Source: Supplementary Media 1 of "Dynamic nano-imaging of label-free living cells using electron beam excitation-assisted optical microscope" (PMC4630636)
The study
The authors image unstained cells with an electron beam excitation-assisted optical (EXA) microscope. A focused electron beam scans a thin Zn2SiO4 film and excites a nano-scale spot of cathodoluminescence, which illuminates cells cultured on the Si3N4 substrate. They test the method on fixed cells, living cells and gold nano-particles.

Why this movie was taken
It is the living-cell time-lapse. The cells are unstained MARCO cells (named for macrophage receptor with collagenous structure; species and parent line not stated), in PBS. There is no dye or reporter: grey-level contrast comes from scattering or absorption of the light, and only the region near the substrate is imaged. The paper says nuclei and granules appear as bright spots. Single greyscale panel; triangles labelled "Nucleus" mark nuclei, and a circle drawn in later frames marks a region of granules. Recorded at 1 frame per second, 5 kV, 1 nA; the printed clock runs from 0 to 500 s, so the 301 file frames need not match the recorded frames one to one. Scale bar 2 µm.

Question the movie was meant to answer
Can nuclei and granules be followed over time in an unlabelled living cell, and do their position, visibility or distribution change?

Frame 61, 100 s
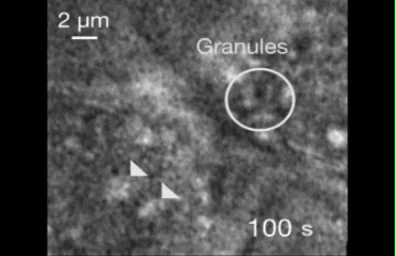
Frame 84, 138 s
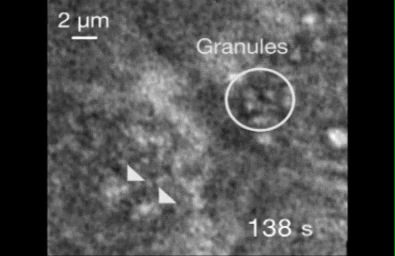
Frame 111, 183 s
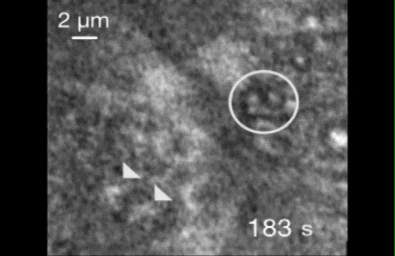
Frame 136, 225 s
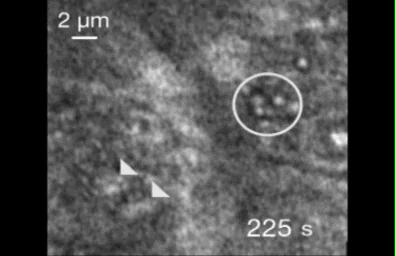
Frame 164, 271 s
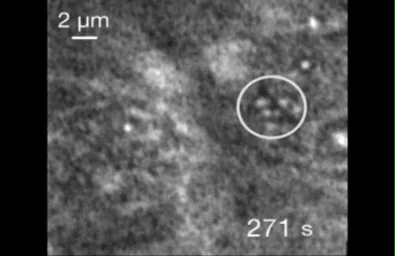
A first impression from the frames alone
Granule side and nuclear side move apart across a groove while structures between and beyond them stay nearly still. Seen: from 138 to 271 s the circled granules and the marked nuclei shift in roughly opposite directions, while the large bright body hardly moves. Known: rigid stage drift cannot move structures in opposite directions. Inference: slow cortical flow or deformation within one cell is possible. The dark groove could instead be a boundary between two cells, each retracting from it, which the notes did not fully weigh. Either way, an unlabelled near-substrate view would be reporting cell mechanics, which goes beyond the stated aim of following nuclei and granules.

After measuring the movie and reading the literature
Two regions slide past each other across groove
In one recording of unstained living cells, the material on the two sides of a dark groove moved about half to one micrometre in nearly opposite directions over two minutes, sliding along the groove more than opening it, while a bright body and several other nearby features hardly moved.

What cannot be settled comes first. This is one recording with one groove. There are no fixed beads, fixed-cell movie, membrane label or inhibitor, and Media 2 is an enlargement of the same recording. The motion is measured; its cause is not.

The first reader saw granules and nuclei shift in opposite directions while other structures stayed put. That is in the pixels. With the moving drawings masked, the granules travelled about 1.1 um down and right between 138 and 271 s, as did a bead outside the circle. The two marked nuclei travelled 0.6-0.7 um up and left, 175-178 degrees from the granules. Around the granules 30 of 30 patches went their way; lower left of the groove 107 of 126 went the other way and none with it (patches overlap). The bright body and the streaks below it moved little. Noise was about 0.2 px against shifts of 6-13 px, and synthetic tests behaved.

Three details change the picture. Relative motion is 1.5-1.7 um along the groove but only 0.7-0.9 um across it: mainly sliding, with some opening. The regions start at overlapping times but stop separately: granules and bead level off near frame 214 while 4 of 4 nuclear-side regions continue. The upper-left side of the same groove hardly takes part (4 of 41 patches).

An imaging artefact is unlikely but not excluded. Row-only, affine and quadratic distortions explain 26-45% of the field; a flexible row-plus-column model explains 67%. Local charging or film deformation would need fixed beads to rule out.

My inference is deformation of the sample, slightly more likely two adjacent cells or lobes (55%) than one cell (45%). Separate stopping and the cell borders in Fig. 2 favour two; overlapping starts and the still upper-left region weaken that. The trigger is open. The paper's 11 electrons/nm2 equals one frame, so about 5,400 reaches the film in 500 s, yet it calls damage very low; a review cites lethal doses of 10-30 for microbes.

The paper reports nuclei moving and granules concentrating, not the opposed sliding; Figs. 1 and 4 do not show this experiment. The nearest known biology, macrophage contact repulsion, is faster and synchronous. What is left as new is a measurement, not a mechanism. Its use is a warning: organelle movement here should be measured against the moving background. A deciding test is beads on the film, a membrane label and a lower dose.

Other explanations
(1) Rigid drift: real before frame 84 (body -8.7, +4.1 px at frame 14), but cannot give opposite motion; excluded for the relative motion.
(2) Scan or field distortion: row-only model explains 26% of displacement variance, affine 43%, quadratic 45%. A row+column separable model explains 67%, the figure least favourable to me; it has many free terms and misses the local pattern. A flexible local charging or film deformation cannot be excluded without fixed beads; the authors state Zn2SiO4 prevents charge-up. Together about 10%.
(3) Moving overlays: they do move, but masked tracking and an unlabelled bead agree. Excluded.
(4) Height or focus change: may explain fading nuclei; unlikely to translate the granule cluster and bead by 1 um. About 5%.
(5) Flow or deformation within ONE cell, the first reader's suggestion: about 45% given real deformation; overlapping starts and the still upper-left region fit this too.
(6) Trigger, compatible with either: irradiation or transfer to PBS. The quoted 11 electrons/nm2 equals ONE 1 s frame by its own settings, so about 5,400 over 500 s falls on the film; the fraction entering the cell is unknown. About 50% that stress contributes; untested.

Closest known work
Nearest known: PMC4398973 (opened, passages): colliding Drosophila haemocytes retract their lamellae simultaneously, with actin flow of 3.2 um/min in free cells. Same: regions on either side of a contact move away from it. Differs: labelled, proven two cells, faster, synchronous. Here about 0.25-0.5 um/min per side, shear-dominated, stopping separately, cell identity unproven.
PMC4630636 (opened): same recording; nuclear and granule motion described separately.
PMC4636388 (opened, passages): GFP-MARCO CHO-K1 cells ruffle and their vesicles move centripetally; whether this is the cell line used is not stated.
PMC11984313 (opened, passages): review; lethal doses of 10-30 electrons/nm2 for bacteria and yeast; supports the beam caveat, not measured in these cells.
PMC12849310, PMC10866705: search abstracts only, cortical flow background.
Left as new: only the measurement of opposed, shear-dominated bulk motion in this published recording.

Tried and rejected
Withdrawn on checking: my claim that the two sides START at different times. It rested on x motion alone; along the flow axis the bead starts with the nuclear side. Only separate stopping survives.
First Media 2 tracking ran over the black border and was redone. Darkest-point tracing of the groove jumped to granule shadows in some rows; the tensor angle varied from about -26 to -49 degrees, so the shear/opening split is approximate. Rigid drift, affine, quadratic and scan-line distortion, and overlay motion were tested. Early tracks (before frame 84) of left cytoplasm and rim have lower correlation (0.73-0.76). Late nuclear tracks follow texture while the nuclei fade, though round trips close.

